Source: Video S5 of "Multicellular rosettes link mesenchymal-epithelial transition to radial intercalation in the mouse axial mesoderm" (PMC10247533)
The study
The authors examine how axial mesoderm cells build the epithelium of the node and notochordal plate on the surface of the mouse embryo, and test what the polarity protein Par3 does in it, using fixed and live embryos.

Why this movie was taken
It is the mutant counterpart of a control movie (Video S4). The intact, live embryo is Par3EpiΔ (Sox2-Cre; Par3 deleted in all embryonic lineages but kept in the visceral endoderm), cultured from about E7.25. ZO-1-GFP (white) marks tight junctions. Emerged axial mesoderm cells are recognised by smaller apical surfaces than those of surface endoderm cells. Right: unannotated movie. Left: same movie with axial mesoderm ZO-1-GFP regions hand-coloured, one colour per tracked region; yellow is the main cluster and any region scored as joined to it. Ventral view, anterior up, maximum-intensity projection of confocal stacks, so depth is not shown. One frame every 12 min, printed clock 0.0 to 8.0 h. Scale bar 50 µm.

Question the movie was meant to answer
Without Par3 in embryonic lineages, how do the separate ZO-1-GFP regions of the axial mesoderm behave over time, individually and relative to one another?

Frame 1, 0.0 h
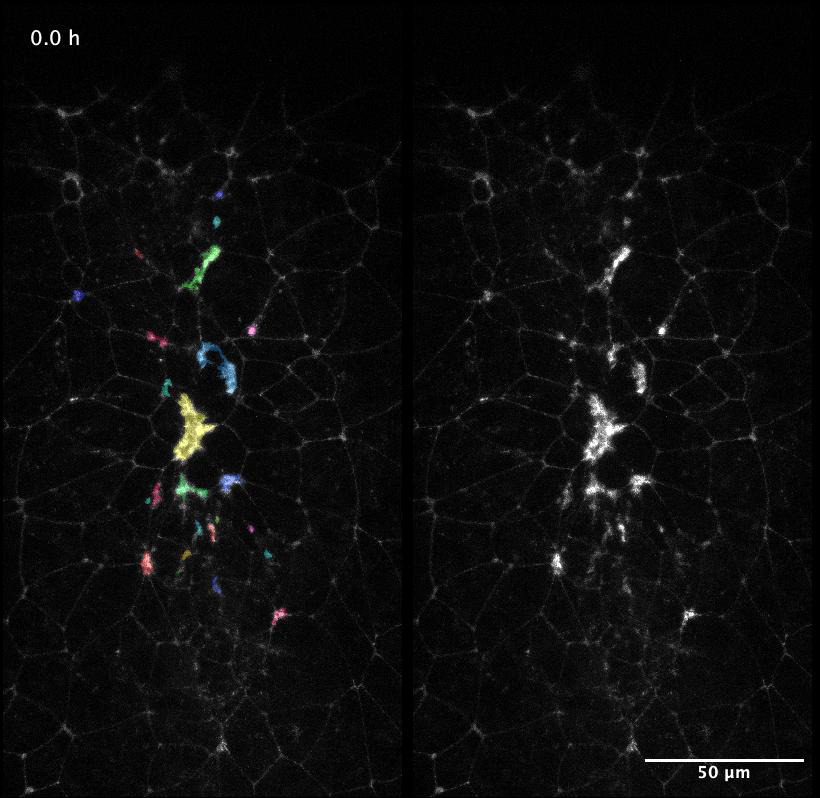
The ventral surface of this embryo is an epithelium under construction. Large, flat endoderm cells cover it, and axial mesoderm cells must come up from beneath, insert between them and form their own small apical surfaces. Normally, emerging cells join through tight junctions into a continuous midline sheet, the node and notochordal plate. In other epithelia, Par3 helps position apical junctions and define the apical domain. Here the embryonic lineages lack it while visceral endoderm keeps it, so the movie tests whether emerged mesoderm can hold its apical surfaces and unite them.

At the start, the mutant mesoderm can already concentrate ZO-1 at the surface, so Par3 is not strictly required for that first step. The junctional surface is fragmented, however: more than twenty separate regions scatter mainly along the midline. The main cluster is about 20 µm long, with a hooked region and an elongated one anterior to it and mostly small patches posterior to it. Several specks sit on endoderm borders or vertices, probably where cells are inserting, though they could equally be shrinking surfaces. Endoderm junctions form a thin, mostly continuous network around them. One frame cannot separate delayed emergence from failed joining or later loss; that depends on whether these islands grow, merge, split or vanish.

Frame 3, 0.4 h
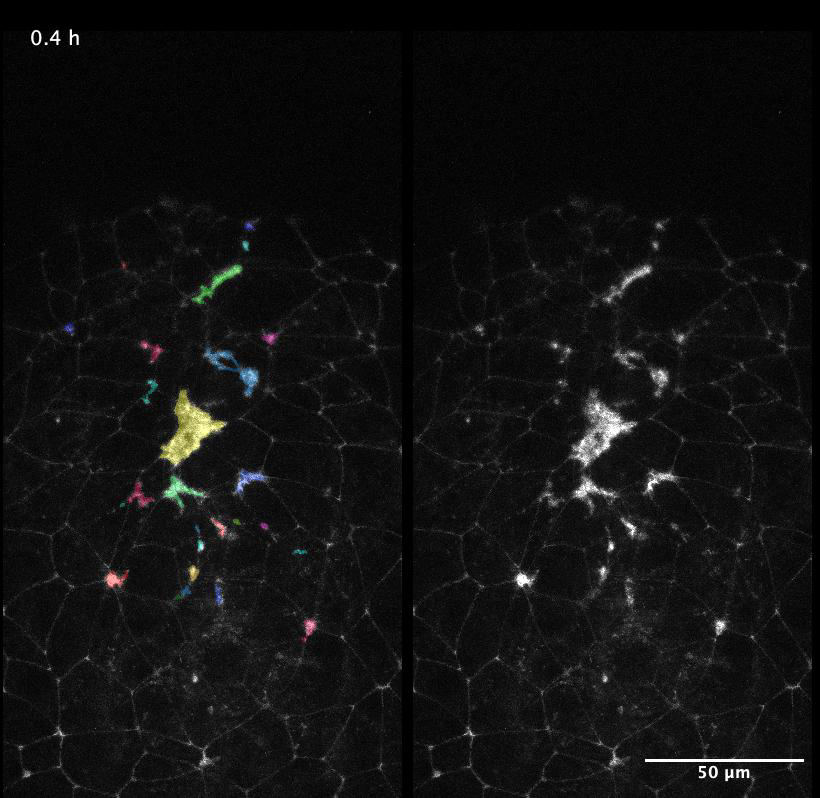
The mutant mesoderm is enlarging its largest apical domain but has not yet joined its islands to it. The main cluster broadens from about 13 to 20 µm, mostly in the last 12 min, while its length hardly changes. Its cells are probably opening their apical surfaces, or newly emerged cells are adding to it; the projection cannot resolve which.

Part of that gain may be passive. Islands on either side of the midline also move apart, the two outer posterior ones from roughly 42 to 62 µm, while the anterior tissue foreshortens, so the surface is probably stretching sideways or the embryo is tilting. The endoderm cells between them look wider too.

The hooked anterior region loses its visible bridge and then regains thin ZO-1 strands, suggesting a tenuous connection rather than a lasting split. The patch just behind the main cluster remains scored as separate despite its closeness. Most small posterior patches persist without marked growth, so poor joining remains possible, but 24 min is too short to call it failure.

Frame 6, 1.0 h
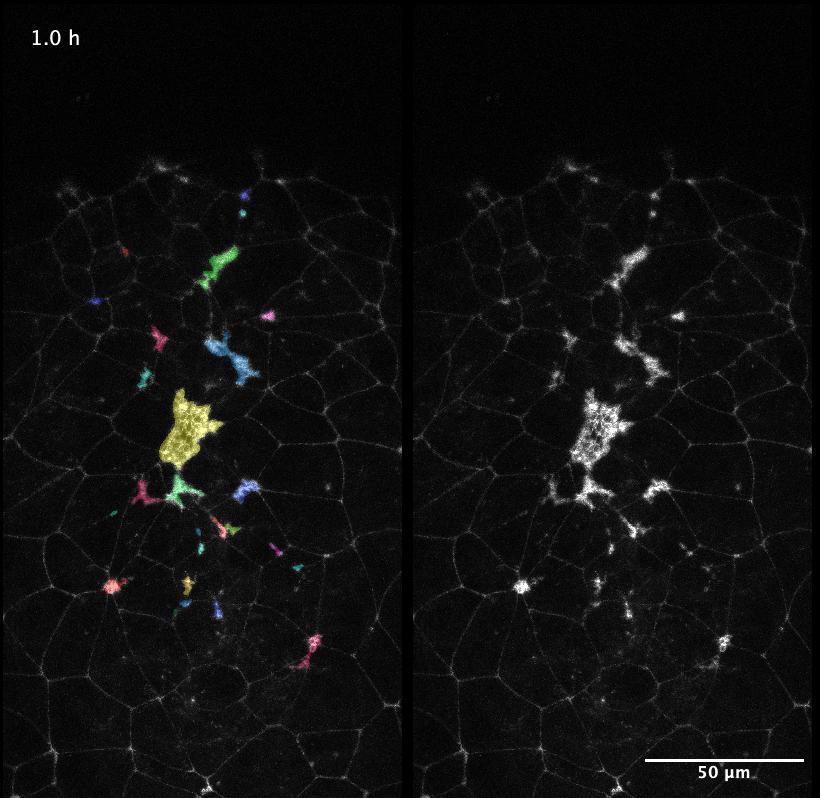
The mutant mesoderm is consolidating connections within some islands and coming into contact between others, but the main cluster has gained no neighbour. The hooked anterior region replaces its thin ZO-1 strands with a thicker bridge, so that tenuous link has held and strengthened. The main cluster grows only slightly, while a fine ZO-1 mesh becomes clearer within it, probably the outlines of several small apical surfaces.

Just behind it, the branched patch closes most of the gap, and its lateral neighbour stretches an arm to meet it. Two small patches farther back also come to abut. All keep separate identities, so proximity has not yet been scored as joining; projection alone could make neighbours seem to touch. Cells along the posterior midline remain as small, broken patches.

The anterior foreshortening noted earlier reverses, mostly within the first 12 min, so embryo tilt probably explains it. The sideways widening stops but does not reverse: the outer posterior islands stay about 62 µm apart, so it was a lasting stretch or flattening of the surface. The surface now lengthens along the midline instead, and the anterior and far posterior islands move from about 109 to 121 µm apart.

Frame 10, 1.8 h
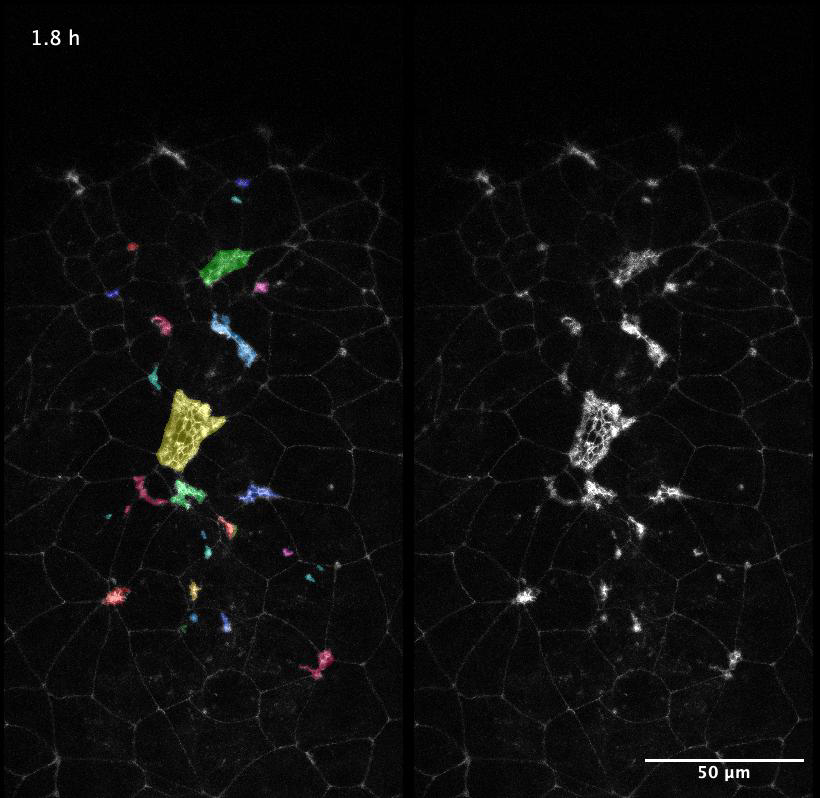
The mutant mesoderm is organising its apical surfaces within islands without uniting the islands. The main cluster covers about a fifth more area, with little change in length, as its blurred ZO-1 mesh resolves into sharp, closed outlines of many small apical surfaces. Its cells can therefore still build coherent tight-junction borders with one another without Par3. The elongated anterior island broadens while its ZO-1 looks dimmer and more spread out, probably as its apical surfaces open, though changing tilt could contribute.

Joining lags behind. The branched patch just behind the main cluster draws in its arms and compacts without being scored as joined, even though it stays within a few micrometres. The hooked region moves about 5 µm anteriorly, away from the cluster, and narrows to a dumbbell. By 1.4 h a small posterior patch divides in two, and a fragment lies separate from the lateral patch beside the branched one, apparently shed from it. Fragmentation thus accompanies internal consolidation, although faint connecting ZO-1 could be missed.

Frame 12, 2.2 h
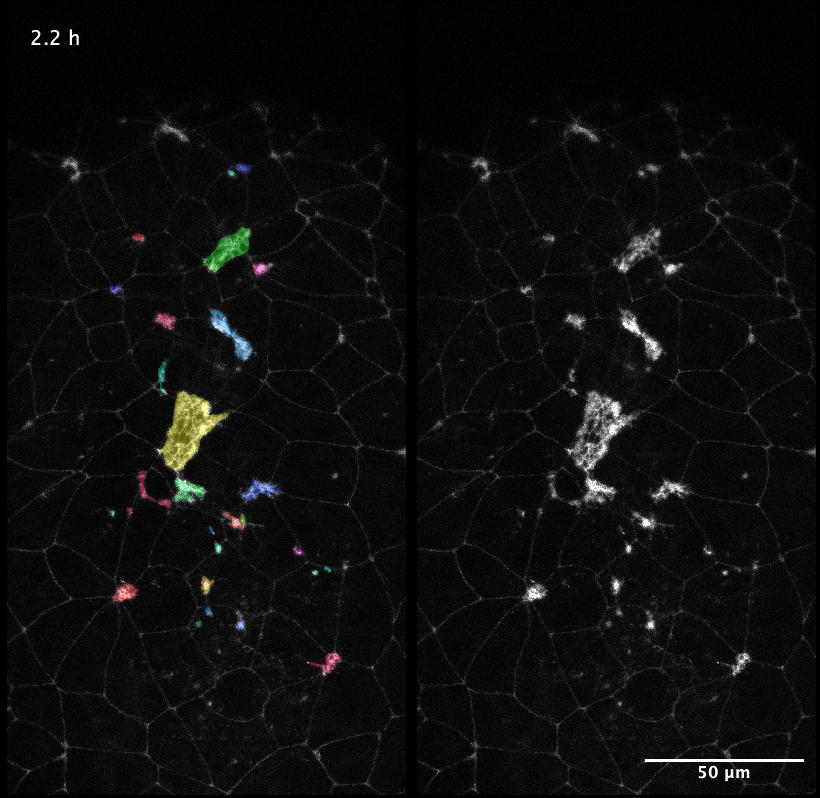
The mutant mesoderm keeps its islands intact but still does not unite them. The main cluster stays about 25 µm long, and the branched patch behind it now nearly touches its posterior tip through a thin ZO-1 strand. It is still scored as separate, so close contact over more than an hour has not produced a shared junctional surface. The cluster's internal mesh looks less crisp, probably through a focus change or junction remodelling.

Smaller islands diverge. A small hooked patch anterior and lateral to the main cluster compacts into a block, while the one between it and the cluster thins into a beaded line reaching toward the cluster. The lateral patch beside the branched one thins too, and its shed fragment stays apart, supporting a real split.

Anterior islands move farther from the cluster, but the endoderm around them shifts forward as well. The hooked region's earlier retreat was therefore probably at least partly whole-surface movement or tilt, not independent migration.

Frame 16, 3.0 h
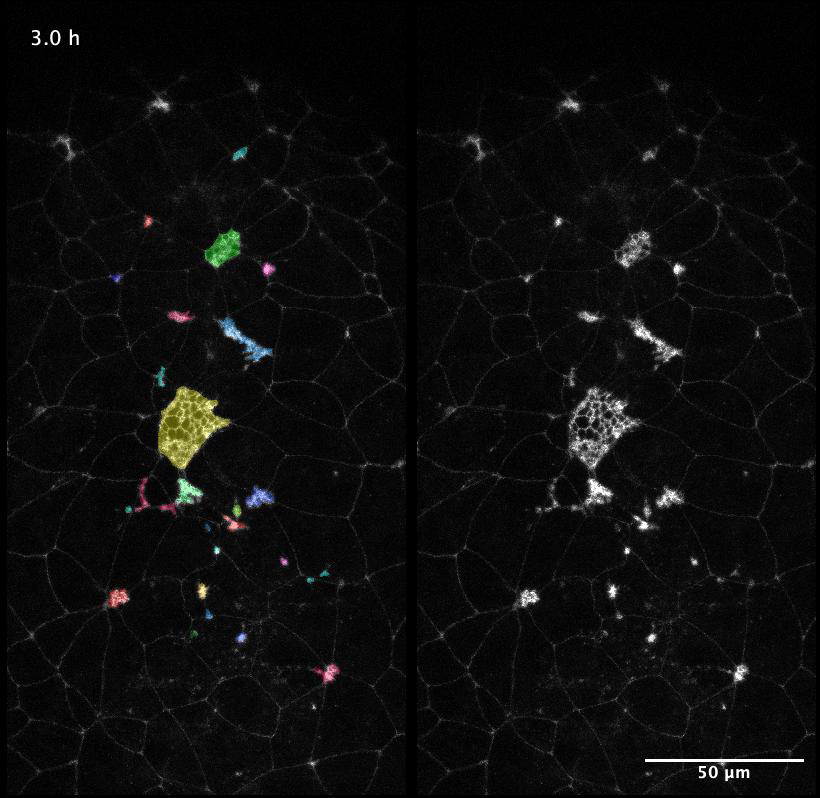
The main cluster expands its shared apical surface while remaining almost isolated. From about 2.6 h its body widens from roughly 14 to 18 µm with little change in length, and ZO-1 resolves into closed, rounded cell outlines, the largest on the side opposite its pointed arm. Distant posterior islands barely spread apart, so tissue stretching cannot explain this; the cells are probably opening their apices, perhaps with new cells adding from below. Apical expansion and junction building within an island therefore proceed without Par3.

The elongated anterior island instead compacts from about 18 to 13 µm as its own cell outlines sharpen. The hooked region stays connected but stretches, fraying at its lateral end in the last 12 min.

Joining remains local: two tiny, nearly touching anterior specks become one patch by 2.6 h. The lateral patch beside the branched one breaks in two at 2.4 h, leaving a medial piece next to the branched patch, while its outer piece takes back the shed fragment by 2.8 h, so that earlier split was reversible. The branched patch still meets the cluster only through a thin strand and remains scored as separate, while the beaded patch that seemed to reach toward the cluster shortens instead of joining.

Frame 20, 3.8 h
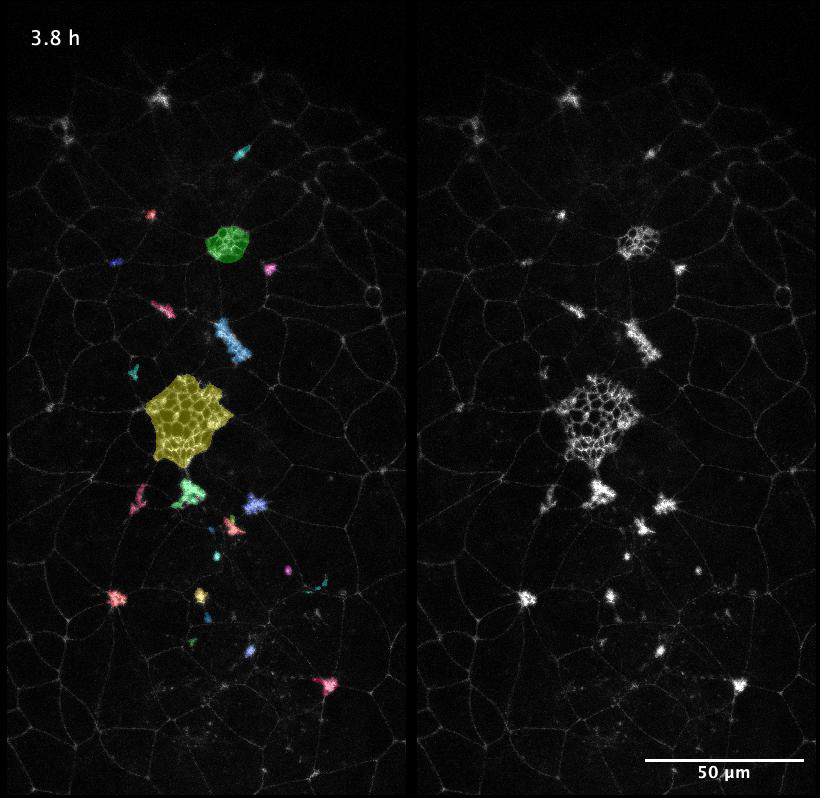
The main cluster keeps enlarging its apical surface without capturing a neighbour. Its span, pointed arm included, grows from about 22 to 28 µm across and 26 to 30 µm along the midline, and its area by nearly half. Most new area appears after 3.2 h on the side opposite the arm, while the surrounding surface holds its width and lengthens by only a few percent, so this is again not stretching. Broad, closed ZO-1 outlines fill its centre, with smaller ones near its posterior tip: probably cells opening their apices, possibly with some still emerging.

Small islands trade material locally. By 3.2 h the outer piece of the broken lateral patch takes in a neighbouring speck tracked separately until then. By 3.4 h the detached medial piece is scored as part of the branched patch. Mutant islands can therefore fuse, yet the branched patch still meets the cluster only by a thin strand.

The hooked region retracts its frayed end into a compact bar, and the anterior island rounds up as its cell outlines open. The beaded patch moves about 8 µm laterally, perhaps displaced by the expanding cluster.

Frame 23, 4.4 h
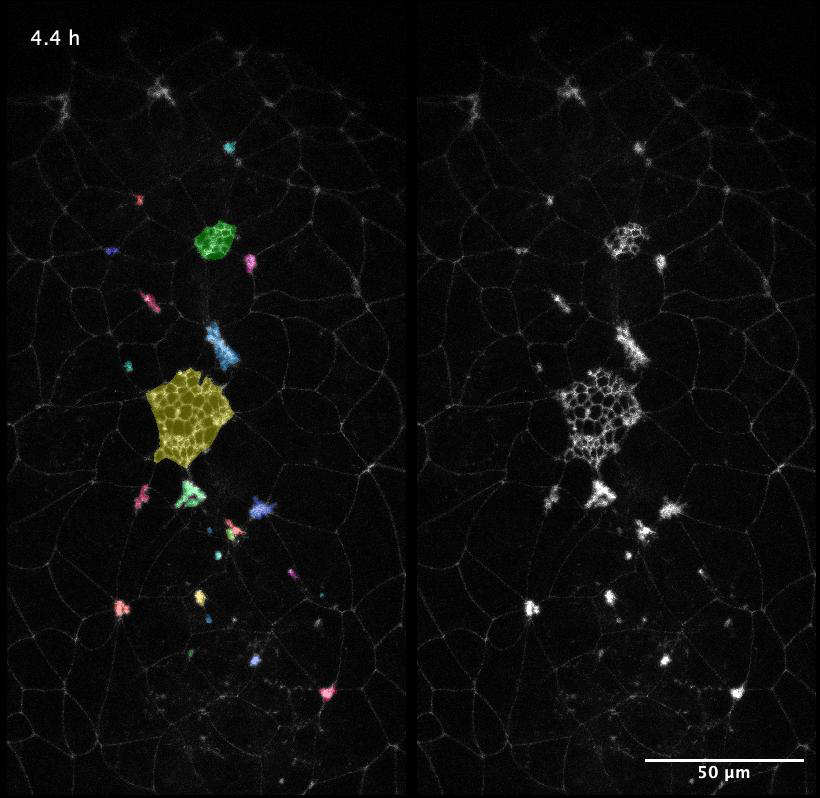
The main cluster slows its expansion and instead remodels its junctions. It stays about 28 µm across and gains only a micrometre or two along the midline, while its central ZO-1 outlines remain broad and closed. Its cells therefore maintain an apical sheet without Par3. Its anterior edge, near the hooked bar, is ragged and notched from about 4.0 h, probably where border junctions are incomplete or being rearranged.

The branched patch keeps a triangular ZO-1 outline with a dim centre, already present at 3.8 h, suggesting that its cells have begun to enlarge their apices. It still meets the cluster only through the thin strand, so apical opening next to the cluster is not enough for joining.

The hooked bar comes within a few micrometres of the cluster, but nearby endoderm and anterior islands also shift several micrometres sideways, so tissue movement or tilt probably contributes. Meanwhile the beaded patch shrinks to a speck, and a frayed posterior-lateral strand is reduced to a dot in the last 12 min: small mutant surfaces can dwindle while the large one persists.

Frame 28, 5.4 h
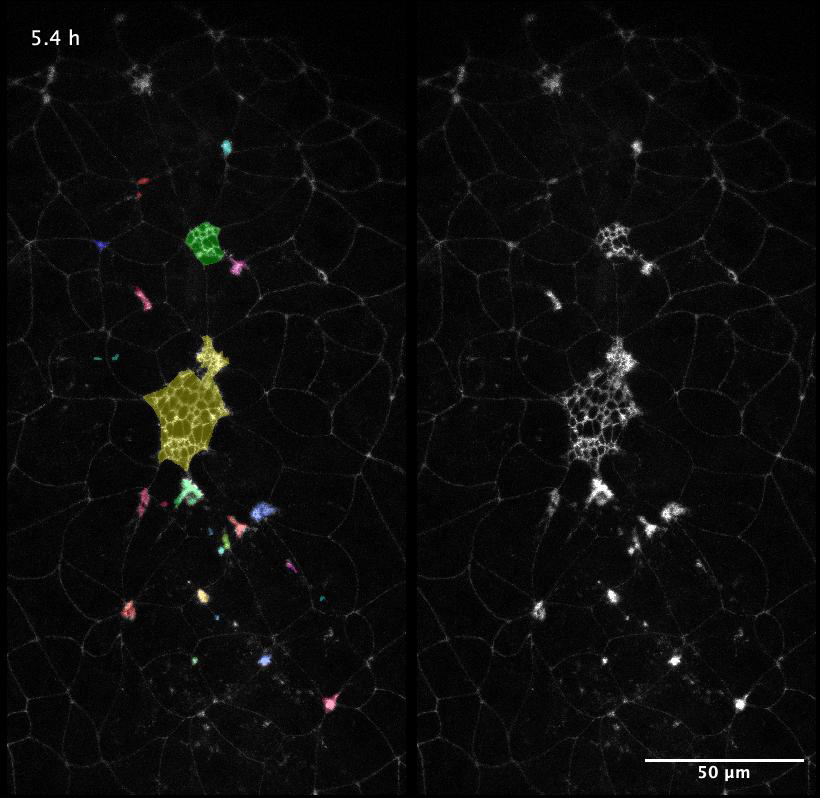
The main cluster makes its first lasting connection with a neighbour, so a large junctional union can occur without Par3. The hooked bar broadens toward the cluster by 4.8 h, meets its anterior edge through a narrow neck at about 5.0 h, and is scored as joined from 5.2 h. This probably reflects junctions forming across the contact, helped by cells bridging the gap. Drift of the anterior tissue may also have helped, and projection cannot prove a seal.

The cluster gains length by this fusion, reaching about 42 µm along the midline. It does not gain by spreading: its original body, about 31 µm long, narrows from about 28 to 26 µm by 5.0 h and loses roughly a tenth of its area before joining. Its notched anterior edge smooths by 4.6 h, so that gap was transient.

Joining remains selective. The branched patch still has only its thin link to the cluster, and the anterior island meets its lateral neighbour by a fine strand but stays scored as separate. Elsewhere, two small surfaces, the remnant beaded patch and an anterior speck, each break in two, and an abutting posterior pair pulls apart.

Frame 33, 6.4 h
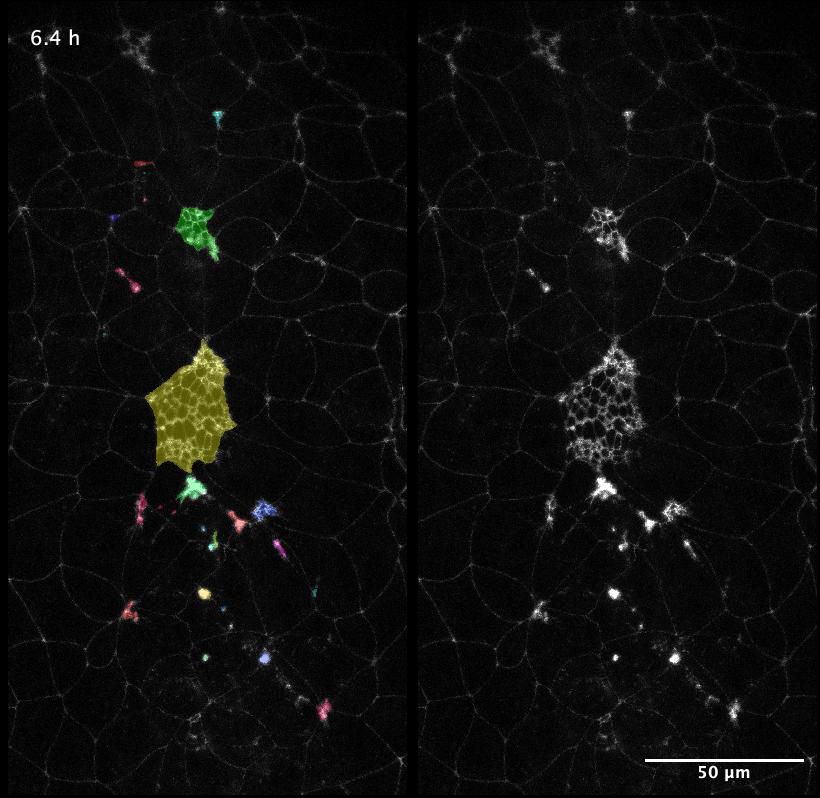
The main cluster turns its narrow anterior link into a true extension of the sheet. The gap between the hooked bar and the original body shrinks and is gone by 6.0 h, the neck broadens, and closed ZO-1 outlines run across the former boundary. Length stays near 42 µm while area grows by about a quarter, so the cluster consolidates by filling this gap and broadening at its anterior shoulder rather than lengthening. Junctions probably zipped together there as cells opened their apices, perhaps with new cells emerging.

The anterior island repeats this on a smaller scale: the fine strand to its lateral neighbour thickens, the two are scored as joined from 5.8 h, and the neighbour settles along its flank. It still lies over 20 µm from the cluster.

Posterior joining remains poor. The branched patch loses its dim centre, reversing its earlier opening, and stays separate. Two patches lateral to it are scored as joined only at 6.2 h, so they make no stable union. The beaded remnant dwindles almost to nothing. Fusion without Par3 is thus possible but uneven, favouring the larger islands.

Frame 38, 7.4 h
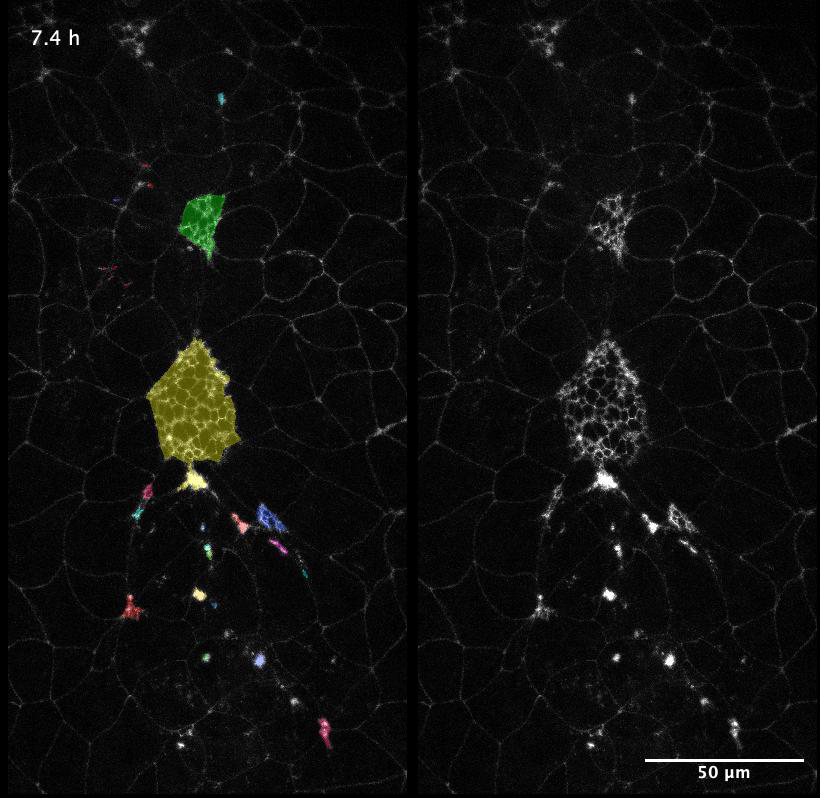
The main cluster finally captures the branched patch behind it, scored as joined from 6.8 h after hours of near contact. Par3 loss therefore does not bar posterior union, although this one is slow and still slight: only a narrow ZO-1 neck, about 2 µm wide, joins them, and the patch stays compact and intensely labelled, without the open cell outlines of the sheet. Its cells have probably not expanded their apices. The union extends the cluster to about 48 µm, while the original body hardly grows; its former anterior neck fills out into a smooth taper.

Apical opening is not confined to the sheet. The anterior island lengthens from about 16 to 22 µm as its ZO-1 becomes dimmer and more spread out, and the outer of two patches lateral to the branched one opens several closed outlines, its area growing from about 32 to 46 µm². Neither joins the cluster.

Small surfaces remain unstable. That outer patch is scored as joined to its inner neighbour at 6.8–7.0 h and then separate again, although a fine strand persists. A patch on the opposite side is scored as two from 6.6 h, but its ZO-1 still looks nearly continuous. An anterior dumbbell breaks into faint fragments from 7.0 h, and the beaded remnant disappears.

